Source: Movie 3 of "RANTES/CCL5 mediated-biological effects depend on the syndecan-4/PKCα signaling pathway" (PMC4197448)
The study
The authors put normal or mutated syndecan-4, a cell-surface proteoglycan, into human umbilical vein endothelial cells (HUV-EC-C line) and test how its intracellular part affects responses to the chemokine RANTES/CCL5, including migration, spreading, tube formation and PKCα signalling.

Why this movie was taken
To follow PKCα in living cells carrying a syndecan-4 mutant, probably S179A (serine 179 in the intracellular part replaced by alanine). Cells were co-transfected with GFP-tagged syndecan-4 (green, left panel) and DsRed2-tagged PKCα (red, right panel) and imaged by live confocal microscopy (×400) with RANTES/CCL5 (3 nM in the study's methods); the caption says stimulation for 15 min. The panels appear to show the same field in two channels. White arrows in the red panel were added by the authors along part of the cell edge. Frame interval and scale are not given.

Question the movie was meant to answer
Where is PKCα in the cell during RANTES/CCL5 treatment, and does its distribution, or that of syndecan-4, change?

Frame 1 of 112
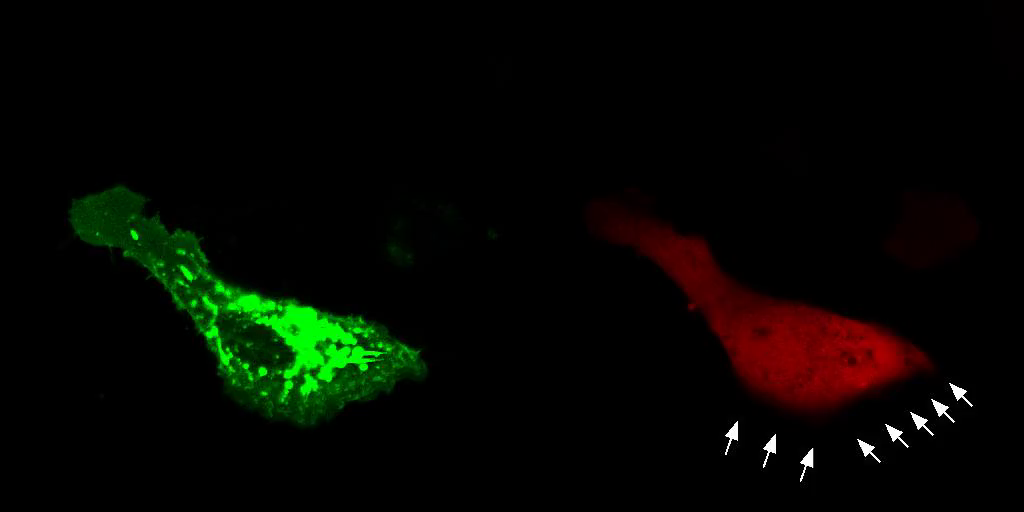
This endothelial cell carries two tagged partners of one signalling module. Syndecan-4 holds chemokines such as RANTES/CCL5 on its extracellular heparan sulfate chains. In other work, its short cytoplasmic tail, clustered with PIP2, binds PKCα and keeps it active at the membrane, where it promotes adhesion and migration. Phosphorylation of tail serine 179 abolishes PIP2 binding and PKCα activation [PMC10708377]; the arrows and the paper's movie list make this almost certainly S179A, in which that brake cannot be applied. The authors' caption uses the arrows to mark membrane-localised PKCα, so the experiment asks whether the kinase really gathers along that edge under RANTES/CCL5.

At this point, most PKCα appears cytosolic. PKCα-DsRed2 fills the cell body and long process fairly evenly, interrupted by small dark spots, probably organelles that exclude it. It is somewhat stronger toward the pointed end but forms no sharp rim along the arrowed margin, where it fades gradually, as expected if the cell thins there.

Syndecan-4-GFP is distributed differently: it crowds into vesicles and clumps beside the nucleus, probably secretory or endosomal compartments swollen by overexpression, with a weaker surface pool outlining the flattened process and fine edge projections. The receptor therefore reaches the surface, but its large internal store does not visibly concentrate PKCα. Whether RANTES/CCL5 has already been added is not shown.

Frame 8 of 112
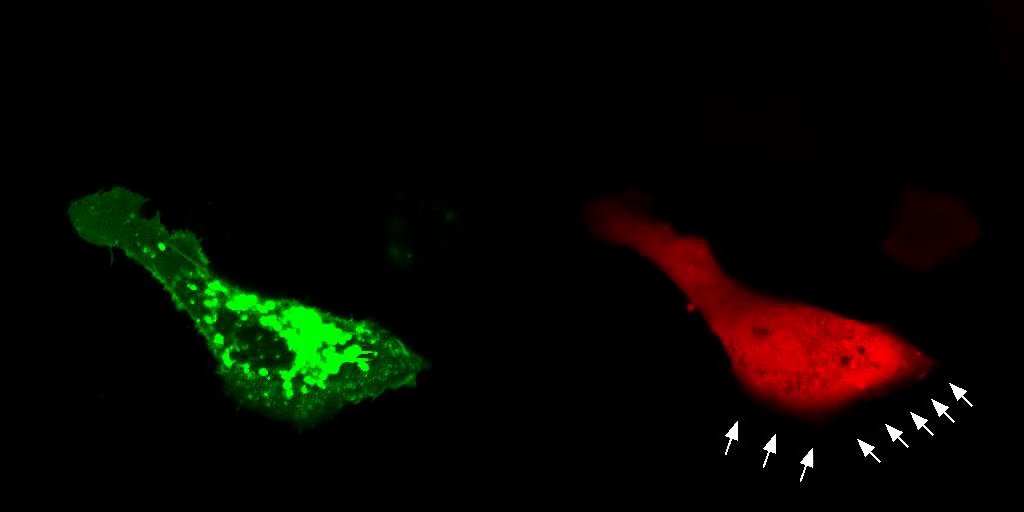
PKCα remains mostly diffuse over this interval, with no sign of recruitment to the arrowed margin. PKCα-DsRed2 brightens most clearly by the latest frame, but it does so through the cell body and process together, and faint neighbouring cells brighten too. That favours a change in detection over new protein or activation. The margin still fades outward without a membrane rim, and the stronger zone behind the pointed end was already there.

I should refine my earlier reading of the dark spots: the one within the nuclear area is probably a nucleolus, implying that some PKCα enters the nucleus. Those near the tip are more likely vacuoles or vesicles.

Syndecan-4 is more mobile. Its carriers change position along the process, probably by motor-driven traffic on microtubules, while the perinuclear store persists. The pointed end shifts from blunt to tapered as its thin edge remodels, so the cell edge is active without visible PKCα enrichment.

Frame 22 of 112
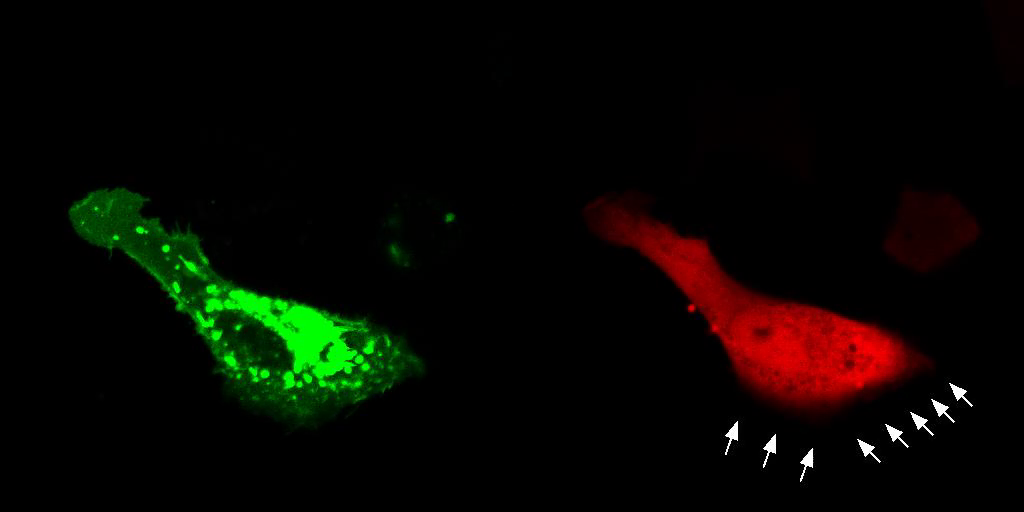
PKCα still behaves as a mainly cytosolic pool: PKCα-DsRed2 remains diffuse, and the arrowed margin gains no rim even as the thin edge beneath it remodels. Fine spikes, probably filopodia or retraction fibres, appear around the pointed end in the syndecan-4 signal, and its tapered tip becomes frayed. A second small PKCα-containing bead appears on the opposite, unarrowed flank near the neck. By now the first bead, which has been there from the start and also carries syndecan-4, is clearly brighter in PKCα than the cytosol beside it (about 1.7-fold). Cytosol simply filling a tiny bleb should not exceed its source, so PKCα is probably concentrated there, by docking on membrane, trapping or clumping of the tagged kinase.

The clearest change is in syndecan-4 traffic. Its perinuclear store becomes more compact, surrounded by rounder separate vesicles, while more carriers occupy the distal process than before. This fits vesicle fusion and sorting plus microtubule transport, but whether those carriers are newly exported or endocytosed is unresolved.

The dark spots in PKCα near the tip lie close to rounded syndecan-4 vesicles, so some may be the same compartments, their lumens excluding the kinase.

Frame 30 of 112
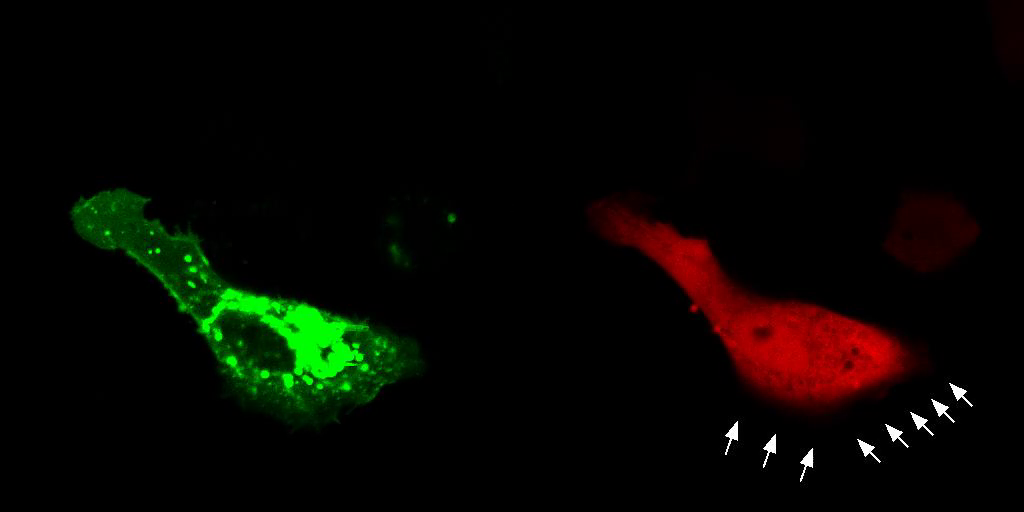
PKCα stays in the cytosol and nucleus, and the arrowed margin still fades outward with no membrane rim. The kinase fills a smooth oval around the nucleolus that matches the area syndecan-4 vesicles leave empty, which strengthens the case for a nuclear pool. PKCα-DsRed2 dims in the nucleus by about an eighth and by more in the zone behind the pointed end, but holds its level in the long process and the neighbouring cell. Uniform bleaching would not spare those, so a small shift in the section through the cell is likelier, and there is no matching gain at the arrowed edge. The PKCα-rich beads on the unarrowed flank brighten midway and dim again together with the syndecan-4 at the first bead, as small objects passing through focus would.

Syndecan-4 keeps being sorted. Separate vesicles along the nucleus crowd into a more continuous band joined to the main store, probably by clustering or fusion, though these frames cannot tell the two apart. Carriers in the process change position, consistent with continuing motor-driven transport, but show no clear net direction. The pointed end becomes blunter as its thin tip withdraws, while fine spikes persist along the lower margin. Edge remodelling and receptor traffic therefore continue without visible PKCα recruitment there.

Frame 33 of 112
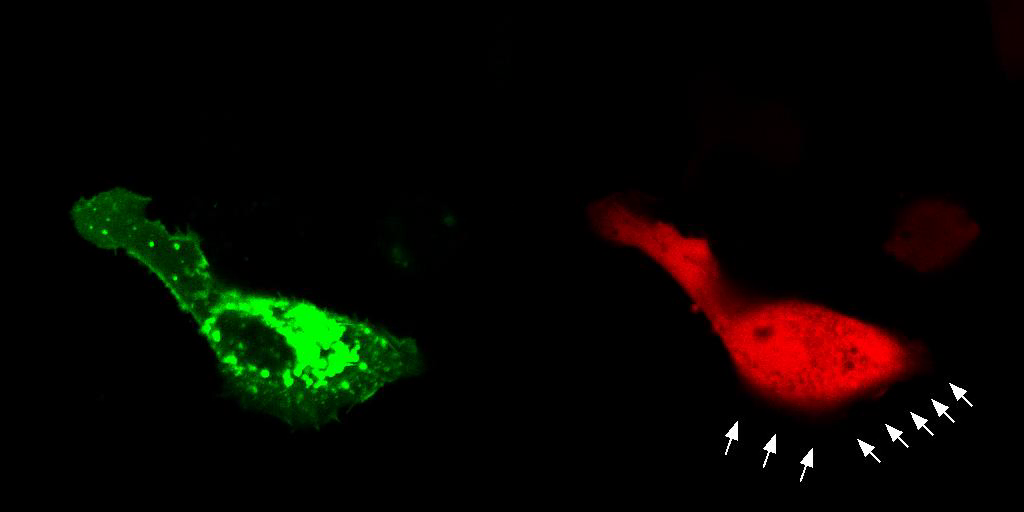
PKCα remains a cytosolic and nuclear pool without recruitment to the arrowed margin. PKCα-DsRed2 jumps by about 30% between two successive images in the cell body, nucleus, process and neighbouring cell alike, while the edge still fades outward and syndecan-4 does not brighten. A step shared by separate cells is a change in detection, not synthesis or translocation, and it can hide any slow bleaching underneath it.

The cell's own change is at the neck. The concave margin on the arrow-free upper side, sharp before, begins to blur and fade in both PKCα and syndecan-4. The thin cell sheet there is probably retracting or lifting out of the optical section, as a cell losing attachment along one flank would.

Syndecan-4 carriers keep turning over in the process: the larger vesicles midway along it give way to fewer, smaller spots, through transport, fusion or movement out of the optical section. Fine spikes carrying syndecan-4 stand out more along the lower margin and around the pointed end; some may be new or newly in focus. Near the tip, the two main PKCα-excluding spots give way to a cluster of smaller ones, suggesting that vacuoles or vesicles there are rearranging.

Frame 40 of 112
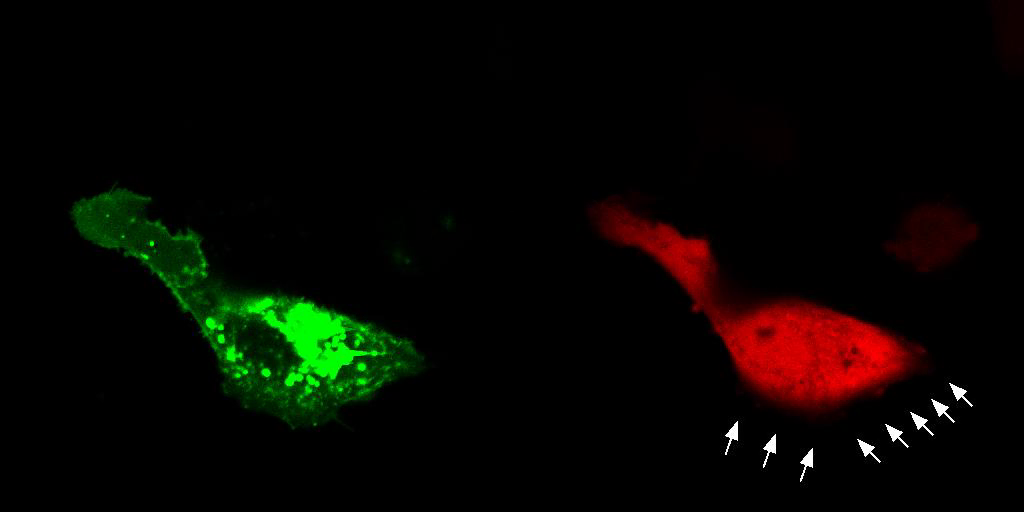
The cell pulls in or lifts one flank of its neck while PKCα stays in the cytosol and nucleus, still without a rim along the arrowed margin. The concave margin joining body and long process, on the side away from the flank beads, loses much of its remaining PKCα and syndecan-4 and becomes a blurred haze. The process now meets the body through a narrower in-focus bridge. The other outlines of the process stay sharp, so a local retraction or detachment fits better than focus alone.

PKCα-DsRed2 otherwise dims by about a tenth through the nucleus and process, and the neighbouring cell dims too, so bleaching or detection explains this better than redistribution. As the pointed end becomes tapered again, PKCα extends into it as a diffuse fade, consistent with cytosol filling a reshaped tip. The PKCα-excluding spots near it remain clustered but keep rearranging, as mobile vesicles or vacuoles would.

Syndecan-4 sorting now runs the other way: the band along the upper side of the nucleus breaks into separate patches. This suggests the earlier joining was at least partly reversible clustering rather than complete fusion. The main store also gains a narrow projection toward the pointed end, possibly a tubule or aligned vesicles. Carriers in the distal process become sparser, through transport or leaving the optical section, with no matching change in PKCα.

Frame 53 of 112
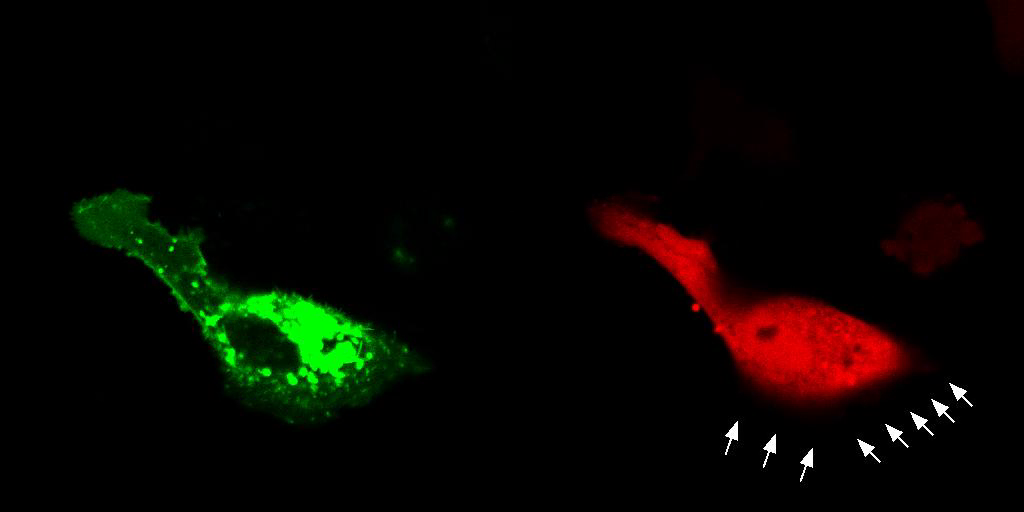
PKCα still stays in the cytosol and nucleus, with no rim along the arrowed margin. The stronger zone behind the pointed end remains broad and fades outward, as a thicker volume of cytosol would. Late in the interval PKCα-DsRed2 brightens in the process, and faint neighbouring cells brighten too, so focus or detection again explains this better than recruitment.

PKCα does become strikingly concentrated in the bead on the unarrowed flank near the neck. The bead turns round and reaches the detection limit, at least 1.6 times the adjacent cytosol and above even the thick nuclear region, while its syndecan-4 changes little. A smaller one stands out beside it. Syndecan-4 has marked this bulge throughout, so it is membrane-bounded. Passive filling with cytosol cannot make it brighter than the cell; local docking, trapping in a pinching bleb or clumping of the tagged kinase all could.

The neighbouring PKCα-expressing cell draws in and then sprouts small rounded knobs.

Syndecan-4 vesicles again close into a nearly continuous band around a sharply outlined nucleus, and the narrow projection from the main store is lost, so it was transient. Small carriers and spikes along the lower margin fade together, suggesting the optical section now lies higher; part of this apparent reorganisation may therefore be focus. The pointed end withdraws to a thin, faint tail, so its edge keeps remodelling without PKCα enrichment.

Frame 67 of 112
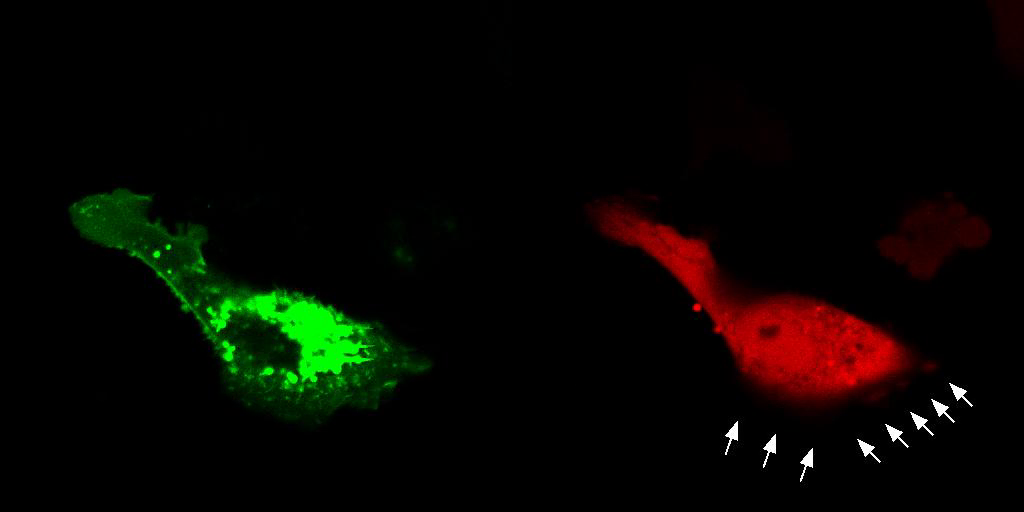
Syndecan-4's internal store is extending toward the pointed end while PKCα remains mainly cytosolic and nuclear. The gap within the store closes, and its front develops several tapered fingers that multiply, unlike the earlier single projection. They may be membrane tubules or vesicles drawn along microtubules, but most lie parallel to the image lines and the signal is saturated, so fast vesicles smeared during recording are also possible. On the neck side, vesicles regroup into clumps, and two carriers in the process barely move late on, perhaps tethered or paused.

The thin tail thickens at its tip, where syndecan-4 strengthens and a small PKCα bead appears. Because both rise together, cytosol filling a swollen tip is likelier than docking, but local recruitment cannot be excluded. The nearby lower margin becomes lobed, suggesting ruffling, and two faint PKCα patches sit in it, far dimmer than the body and not joined into a rim. PKCα dims slightly through the cell body, but the bead on the unarrowed flank stays at the detection limit, so its enrichment is lasting.

The neighbouring PKCα-expressing cell's knobs swell into smooth, rounded lobes as its outline enlarges. They resemble blebs, where membrane has detached from the actin cortex, but broad spreading protrusions after its earlier contraction would also fit.

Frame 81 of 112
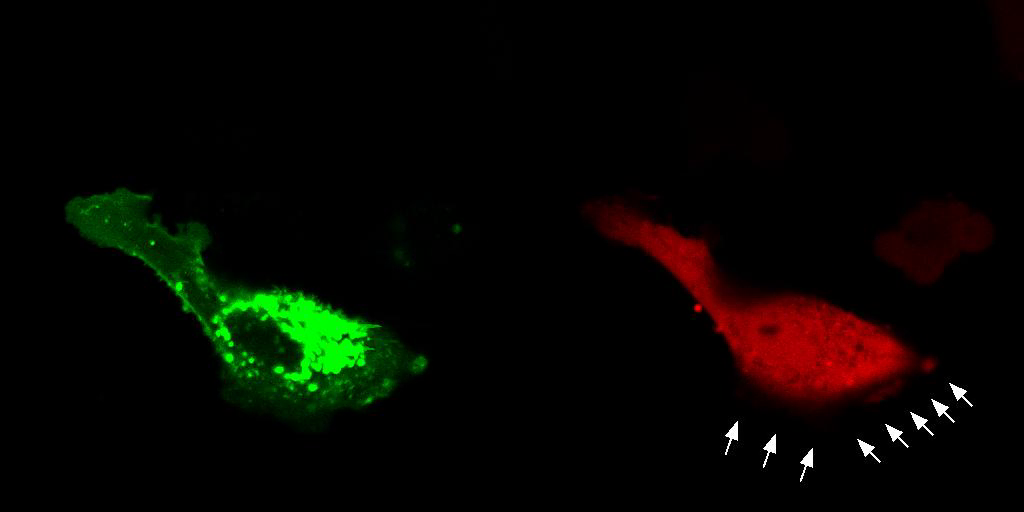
PKCα remains mainly cytosolic and nuclear, but small amounts now occupy reshaped parts of the arrowed margin. The tip swells into a rounded bead containing both PKCα and syndecan-4, with PKCα at about 60% of the level in the nuclear region. The patches in the nearby lobed edge join into a PKCα streak, separated from the cell body by a darker gap; it is strongest midway and already weakening by the latest frame. Bead and streak stay dimmer than the body, so cytosol filling a bleb-like tip and a ruffle is the likelier explanation. Local docking cannot be excluded without a membrane or volume marker.

Syndecan-4's store keeps rearranging: its fingers shorten midway and sharpen again later. Gaps reopen within it, while the neck-side clumps give way to smaller, rounder vesicles. Carriers also move along the neck and process, ending the pause seen earlier, without drawing PKCα with them.

The neighbouring cell's lobes widen and merge with one another while its outline keeps enlarging. Blebs are typically drawn back within 1–2 minutes [PMC4632591]; these are not withdrawn but absorbed into a broader cell, so re-spreading after contraction now fits better than a blebbing cycle.

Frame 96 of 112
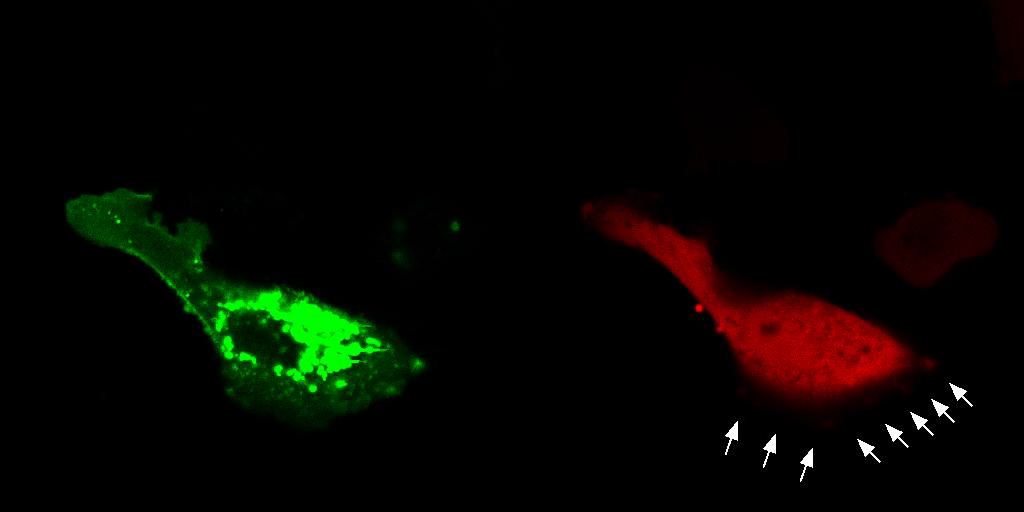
PKCα is withdrawing from the reshaped parts of the arrowed margin, which weakens the case for stable docking there. The PKCα streak beside the lobed edge fades midway as that edge smooths, and the tip bead shrinks and dims by about a third. Syndecan-4 does the opposite at first: it nearly doubles at the tip into a compact spot before easing late on, so the receptor gathers without holding a comparable amount of kinase. This fits cytosol leaving a collapsing ruffle and bleb, although a focus shift could contribute. Late on, a small PKCα spot strengthens at the far end of the long process without a clear syndecan-4 counterpart, perhaps another small protrusion.

Syndecan-4's store again sends fingers toward the tip. One becomes a long, curved strand that is gone by the latest frame, as expected of a short-lived tubule drawn along a microtubule. Round vesicles below the nucleus give way to elongated segments, through clustering or fusion, and a large carrier in the process appears, then vanishes. PKCα in the cell body follows none of this traffic.

The neighbouring cell's lobes have merged into one smooth, larger outline, completing what looks like re-spreading.

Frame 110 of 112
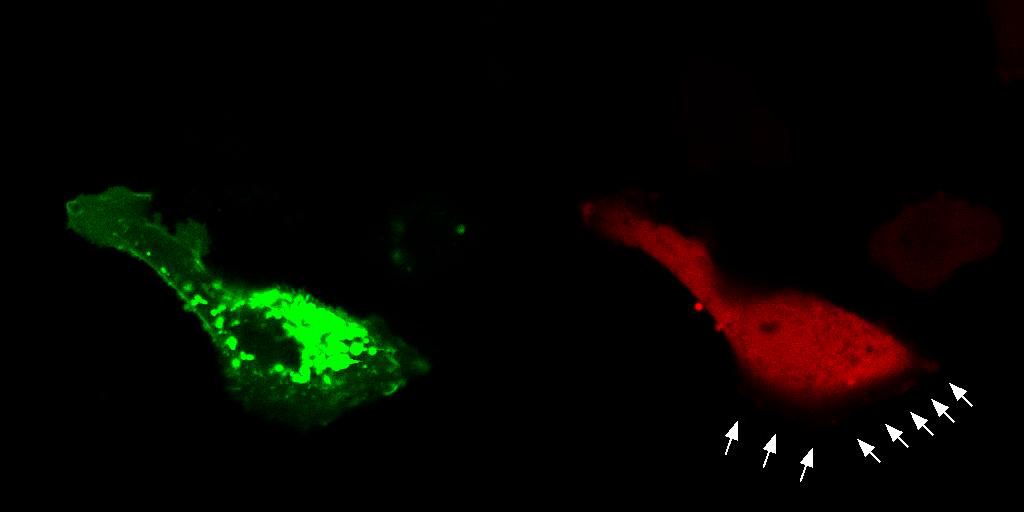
PKCα ends this interval still mainly cytosolic and nuclear, with no continuous rim along the arrowed margin, even though syndecan-4 is reorganising beside it. Near the tip, syndecan-4 outlines curved folds, one briefly a closed ring, probably ruffles or a forming macropinocytic cup. A faint PKCα patch accompanies the lower fold, well below the body's level, as a little cytosol in a ruffle would give. The compact syndecan-4 spot at the tip disperses, so that concentration was temporary.

Syndecan-4 carriers enter the neck as elongated clusters, then separate into rounder vesicles. A large one at the base of the side lobe appears, lingers and is gone, through transport or leaving the optical section. The store's fingers reach out midway, then shorten.

At the far end of the process, syndecan-4 now forms a small ring where PKCα is brighter, supplying the counterpart I found missing earlier and favouring a cytosol-filled protrusion. In the cell body, a compact PKCα spot just inside the lower margin stands out, but it is a persistent feature near this place since the first frames. The bead on the unarrowed flank also remains far brighter than the cytosol beside it. PKCα is therefore held at a few fixed points rather than recruited along the edge.

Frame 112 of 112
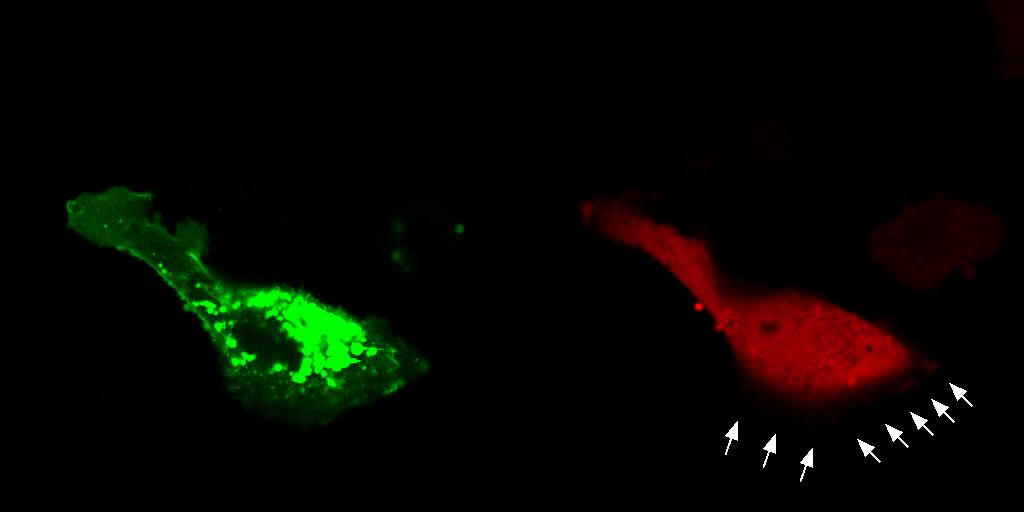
PKCα ends the movie as it began, mainly cytosolic and nuclear, with no rim along the arrowed margin. The spot inside the lower margin is still there, and the bead on the unarrowed flank remains about twice as bright as the adjacent cytosol, so both outlast the temporary tip bead and ruffle. PKCα-containing beads beside the neck become more clustered. The neighbouring cell, now broad and smooth, puts out one small rounded bud, which could be a bleb.

Syndecan-4 changes only locally. Neck vesicles regroup, while the main store keeps its short fingers. The curved fold near the tip becomes less distinct, as a ruffle settling would. A syndecan-4 line lengthens at the base of the side lobe, probably a membrane fold seen edge-on, without matching PKCα.

Across the movie, receptor traffic and edge remodelling continue without sustained PKCα recruitment to the arrowed edge. Losing the serine 179 brake was therefore not enough to produce a visible translocation to that edge in this cell. Diffuse fluorescence could still hide a small active membrane pool, and without an unstimulated period the effect of RANTES/CCL5 cannot be isolated.

